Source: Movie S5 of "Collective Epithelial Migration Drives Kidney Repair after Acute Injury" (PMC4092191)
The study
The authors use a 405 nm laser, focused through a confocal microscope, to injure a short segment (usually 20–100 µm) of the GFP-expressing pronephric (larval kidney) tubule in living, anaesthetised zebrafish. They then follow the tissue by time-lapse imaging and examine the roles of cell migration, cell proliferation and changes of cell identity in repair.

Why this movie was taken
It is one of several recordings of segmental injury at different ages and tubule positions. The larva is 5 days post fertilisation, line ET11-9, with GFP (green) in kidney tubule epithelium; there is no separate marker for dead cells, nuclei or lumen. The laser dose is set to dim GFP by about half at first in the treated segment and to kill its cells. Each frame is a flattened confocal stack; 36 frames, 20 min apart, about 11.7 h in all. Single panel, no printed clock, labels or scale bar. The delay between laser treatment and the first frame is not stated, and the injured site is not marked.

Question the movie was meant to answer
What happens to the injured segment, and to the position and shape of the remaining tubule epithelium on either side, over the hours after a laser injury?

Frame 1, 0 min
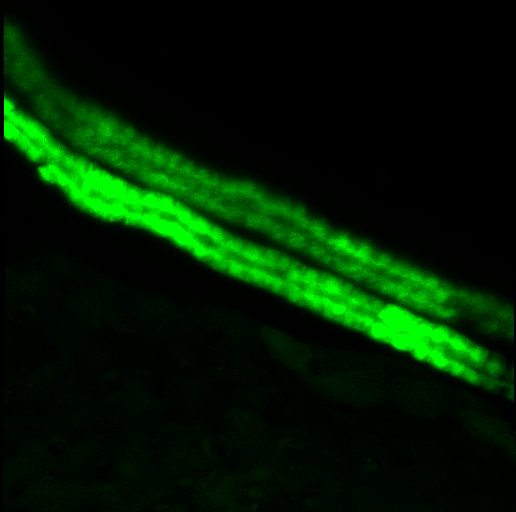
The two pronephric tubules of a 5-day larva run side by side here, each a tube one epithelial cell thick. GFP fills the epithelial cells, so each tubule appears as two walls flanking a dimmer line, most likely the lumen. The fainter, blurrier tubule is probably the contralateral one, lying deeper. In zebrafish of this age, filtrate from the glomerulus is driven toward the cloaca by heart pressure and beating cilia, while the epithelium recovers solutes. That work depends on an unbroken, polarised cell layer resting on its basement membrane.

The experiment kills a short stretch of this layer and asks whether the surviving epithelium on either side stays put, retracts, or moves in to restore the tube.

At this point the brighter tubule is still largely continuous, with its two walls traceable along most of its length, so any lethally injured cells have not yet left a full gap. Its GFP is uneven: a dimmer middle stretch ends abruptly against a much brighter group of cells, and the signal also falls at the far end beyond them. Either could be the treated segment, but regional differences in reporter expression or depth could look similar. A notch in the outer wall near the opposite end may be a bend, a junction or local damage. Later cell loss should distinguish these.

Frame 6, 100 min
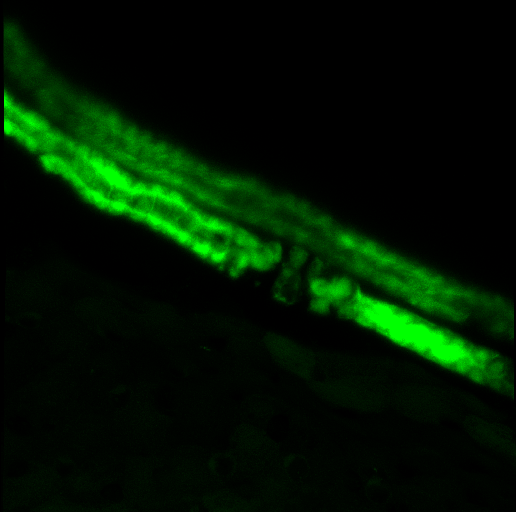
The treated epithelium is dying and the tubule has come apart. The cells that die lie within the dimmer middle stretch, which is therefore the injured segment, although its notch-side margin stays in the tube. The notch persists without spreading, so it is probably a bend or junction. By 20 min cells along the outer wall were ragged and vacuolated, and a cell-sized spot in the inner wall, beside the neighbouring tubule, had also gone dark. Both walls then failed, and between 60 and 100 min the segment broke into pale remnants between two blunt stumps. Delayed fragmentation fits laser-triggered death with loss of adhesion, though GFP alone cannot distinguish apoptosis from necrosis.

The two sides respond differently. On the notch side the lumen has widened, with walls bowed apart and fine strands crossing it, probably because filtrate backs up behind the blockage; if so, this side is upstream. On the other side the lumen line has vanished from about 60 min, suggesting collapse without inflow. The edge of the bright cells there comes nearly one tubule width closer to the injury after 60 min, which could be early migration or passive shortening as the tube compacts. The neighbouring tubule remains continuous.

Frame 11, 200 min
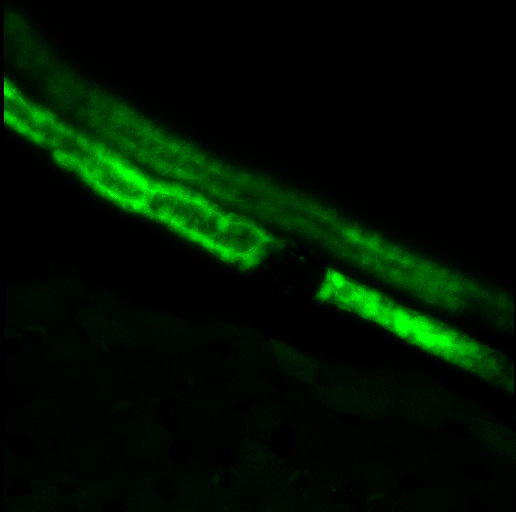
The tubule clears its dead cells, and the surviving epithelium seals both ends of a now nearly empty gap. By 160 min the pale, rounded remnants have shrunk to specks. Phagocytes may be removing them, though none are labelled, and lysis or GFP loss would look similar.

On the distal side (if flow runs as inferred), the bright cells advance into space the dying cells occupied until about 160 min, when their square, well-defined front halts. Cells several tubule widths behind it keep moving toward the injury, while the neighbouring tubule hardly shifts. This long-range, one-sided advance weakens purely local compaction as the explanation and fits collective migration; the slimmer, less uniformly bright stump suggests that some cells stretch as they move.

On the notch side, shedding of damaged cells first moves the edge back. By 200 min a GFP-positive wall caps the distended lumen, and a tapered tip points into the gap alongside the neighbouring tubule, perhaps an early protrusion. The notch moves no more than the neighbouring tubule, but epithelium nearer the wound advances by a third to half a tubule width, so this side is starting to stretch toward the gap. The lumen now bulges in chambers separated by a constriction, consistent with continued pressure behind a sealed end.

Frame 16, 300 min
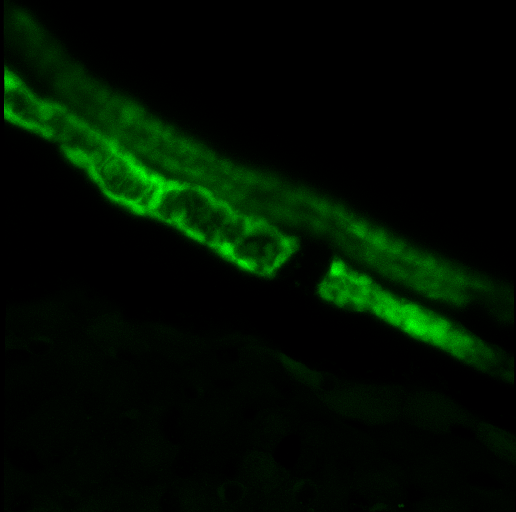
The notch-side epithelium now leads the repair, and the gap has narrowed by more than a third. Its capped end advances mainly between 200 and 260 min and then slows. The outer wall catches up with the leading tip, leaving a blunt front. Small points at that front around 240 min look like protrusions, suggesting active crawling. However, the chambers behind it also swell and their walls thin, so trapped fluid could be pushing the cap forward. In other work, acute distal obstruction reversed tubule migration toward the distal end (PMC3399848), so blockage itself could favour this direction. GFP-positive clumps inside the last chamber are probably shed cells or debris with nowhere to drain.

The notch again moves no more than the neighbouring tubule, whereas cells close to the front advance over half a tubule width. The epithelium between notch and front is therefore lengthening, as stretching of existing cells would produce.

The distal front barely advances, but cells well behind it move about a third of a tubule width toward the injury. They crowd up behind a stationary edge, which may explain why the stump's end flares; its dim pockets could be lumen reopening or cells rearranging. The last specks in the gap have almost gone.

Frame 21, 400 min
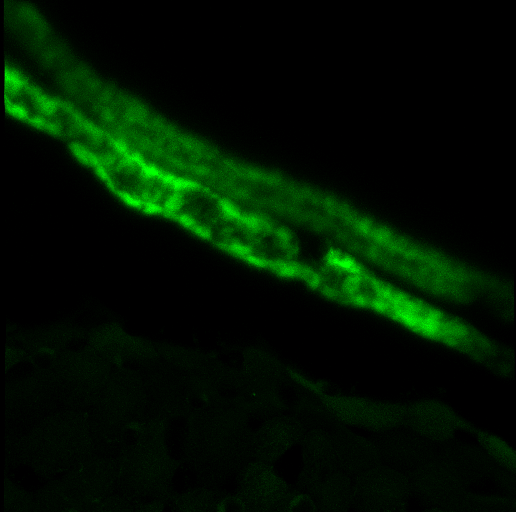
The two stumps meet in this interval, with outer wall joining outer wall first. Until now the notch-side tip beside the neighbouring tubule had led, but after 340 min it rounds off and slips back slightly while the outer wall below it creeps ahead. The distal epithelium now does more of the closing: its outer corner moves nearly half a tubule width into the gap by 360 min, about twice as far as the notch-side outer wall, while its inner corner moves less. Cells further back on the distal side also keep moving up, but have nearly stopped by 400 min. Between 380 and 400 min the notch-side wall extends a slim tongue that closes the last space, leaving an unfilled pocket on the inner side.

The outer gap closes at a fairly steady pace, roughly a quarter of a tubule width every 20 min, without a clear final burst. Steady, local advance led by opposing corners fits crawling cells, perhaps along surviving basement membrane, though no matrix is labelled. The chambers behind the front narrow slightly as it advances, so rising fluid pressure now looks less likely as the main driver, although softer focus exaggerates the wall thickening. GFP shows contact but cannot prove new junctions, and no lumen yet visibly crosses the bridge.

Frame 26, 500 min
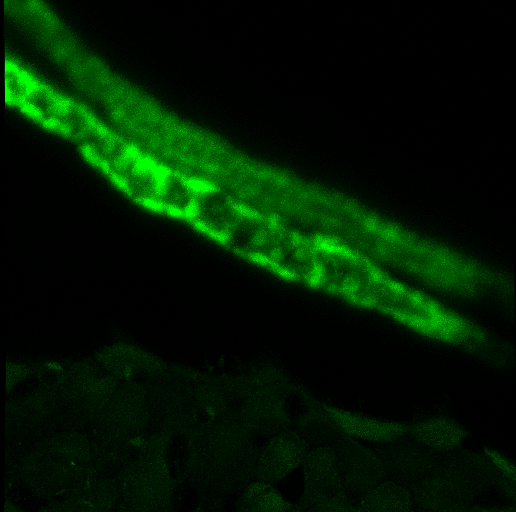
The epithelium completes the second wall of its bridge, so it now encloses the former gap on both sides. The inner pocket persists through 440 min, then shrinks sharply by 460 min and is nearly gone by 480 min. The distal inner corner, which had lagged behind the outer one, now extends nearly half a tubule width toward the notch side, against the slight drift of the tissue, so both stumps contribute to closure.

Behind the join, the rounded cap of the notch-side stump loses its smooth outline and gives way to clumps inside the tube, perhaps cap cells rearranging or trapped debris. The notch-side walls look thin and patchy, as stretched cells would.

The distal stump reopens inside. Its end already held dim pockets, and from about 440–460 min a dim core between two walls reaches back into the formerly solid part. A rounded GFP-positive body sits within this space near the join, probably a shed or rounded cell. Fluid arriving from upstream could inflate the lumen, but a GFP-positive band still crosses the tube at the join. Local repolarisation is therefore equally possible, and through-flow remains unproven.

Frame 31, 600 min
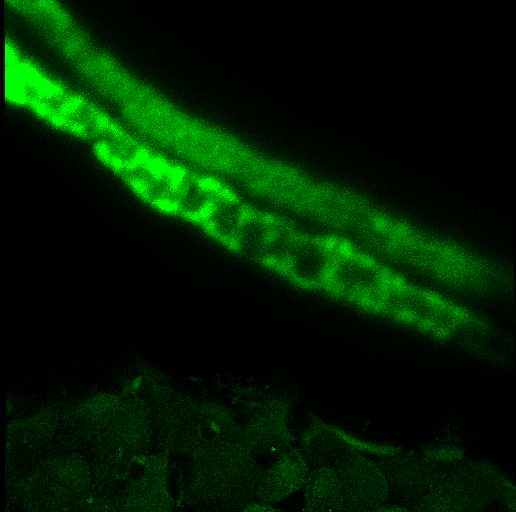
The bridged epithelium now reshapes its interior into tube rather than closing a gap. Just behind the join, a small dark pocket among the clumps enlarges after 500 min and is a distinct round cavity by 540 min, bounded by a thin, slightly bulging outer wall. The clumps next to it have gone, probably reincorporated or cleared, although GFP-positive material further back still divides this cavity from the next. Beyond the join, the rounded body in the distal lumen fades by about 560 min. By then a dim core also runs between two walls to the far part of the formerly solid stump.

A GFP-positive band still separates the two cavities at the join. It may be a true septum or cells overlapping in the flattened stack, so neither through-flow nor its absence is shown. Opening on both sides could come from fluid secreted into local lumens after repolarisation or from fluid beginning to pass through.

The notch, bright cell groups and join shift distally by similar amounts, only slightly more than the neighbouring tubule, so the repaired stretch moves without clear further stretching. Very bright cells appear at its upstream end from 560 min, perhaps carried in, but a focus change could contribute.

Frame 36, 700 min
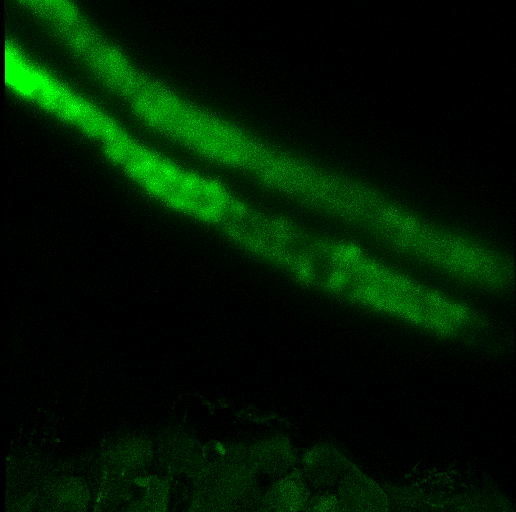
The repaired tubule holds together, and neither side visibly retracts. The join, the flanking bright cells and the notch move only slightly along the body, by little more than the tissue drifts, so the migration that closed the gap is largely over.

Until about 660 min the cavity behind the join stays open and the band crossing it becomes fainter and less complete. This could be the two lumens beginning to merge. However, from 680 min the walls and lumens blur along the whole tubule, including far from the injury, which points to a focus shift rather than lumen collapse. Renewed flow therefore remains unproven.

The bridge is still dimmer than its flanks, and a dark pocket with an indistinct outer wall persists at the join. Thin, stretched cells would explain this, though lower GFP expression or depth could contribute. Continuity has returned within 12 h, probably through migration and stretching of surviving cells. Without nuclear labels, proliferation cannot be assessed; in obstructed tubules it rose clearly only after at least 24 h of stretch (PMC3399848). Full wall thickness and function are not shown.

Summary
The pronephric tubule carries filtrate through one continuous layer of epithelium, so killing a short stretch opens the tube. The treated segment is still continuous at 0 min but fragments between 60 and 100 min. By 200 min its remains have nearly gone and surviving cells cap both ends. The notch-side lumen distends, probably with trapped filtrate, while the other lumen is no longer visible.

Both stumps then close the gap. The distal front moves in before 160 min and its outer corner again from 300 to 360 min; the notch side leads from 200 to 260 min. Their outer walls meet by 400 min, and the inner walls join by about 480 min. Cavities then open on both sides of the join, although a GFP-positive band still crosses it. The tubule stays connected to 700 min.

Displacement graded toward the wound and patchy, thin walls fit stretching of surviving cells during collective migration. GFP cannot show division or restored flow, and blur from 680 min limits judgement of the final shape.

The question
The injured segment dies, fragments and clears, and epithelium from both sides bridges the gap. The gap is nearly empty at 200 min, outer walls have met at 400 min, and two walls span the site by 500 min. The notch-side stump swells and lengthens. The distal stump first becomes nearly solid, flares at its end, then regains a dim core.

The movie also shows movement far from the wound. Distal cells several tubule widths back move more than half a tubule width toward the injury by 400 min, while the neighbouring tubule stays put or drifts the other way. On the notch side, cells near the wound advance well beyond tissue drift, but the notch itself does not, so that stretch lengthens. Unmarked treatment limits mean some bridging cells could be survivors within the irradiated zone. At 700 min the bridge remains dimmer, and its lumen is unresolved.

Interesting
The notch-side lumen swells while the distal lumen disappears (60–200 min). Blocked filtrate could explain this and might stretch cells toward the wound; elsewhere, acute distal obstruction reversed migration toward the distal end (PMC3399848), and the proximal epithelium also reversed after laser injury (PMC9455417). I am moderately confident about obstruction, but less so about a driving role, since the chambers narrow as closure finishes. Tracing filtered fluorescent dextran, then reducing filtration after injury, would test both.

The outer walls join before the inner walls (400–480 min), and the leading position shifts between walls and stumps. The distal front also pauses while cells behind it keep arriving (160–300 min). Local matrix or neighbouring tissue may guide different parts of the front. The sequence is fairly secure, the cause speculative. Labelled laminin and membrane- or actin-labelled mosaic cells would show what each front follows.

Cavities appear on both sides of the join while a band still crosses it (500–600 min). The stumps may rebuild separate lumens before merging, although overlap in the flattened stack could create the band. My confidence is low to moderate. Apical and junctional reporters in unflattened stacks, with dextran passage, would distinguish a septum from an open tube.

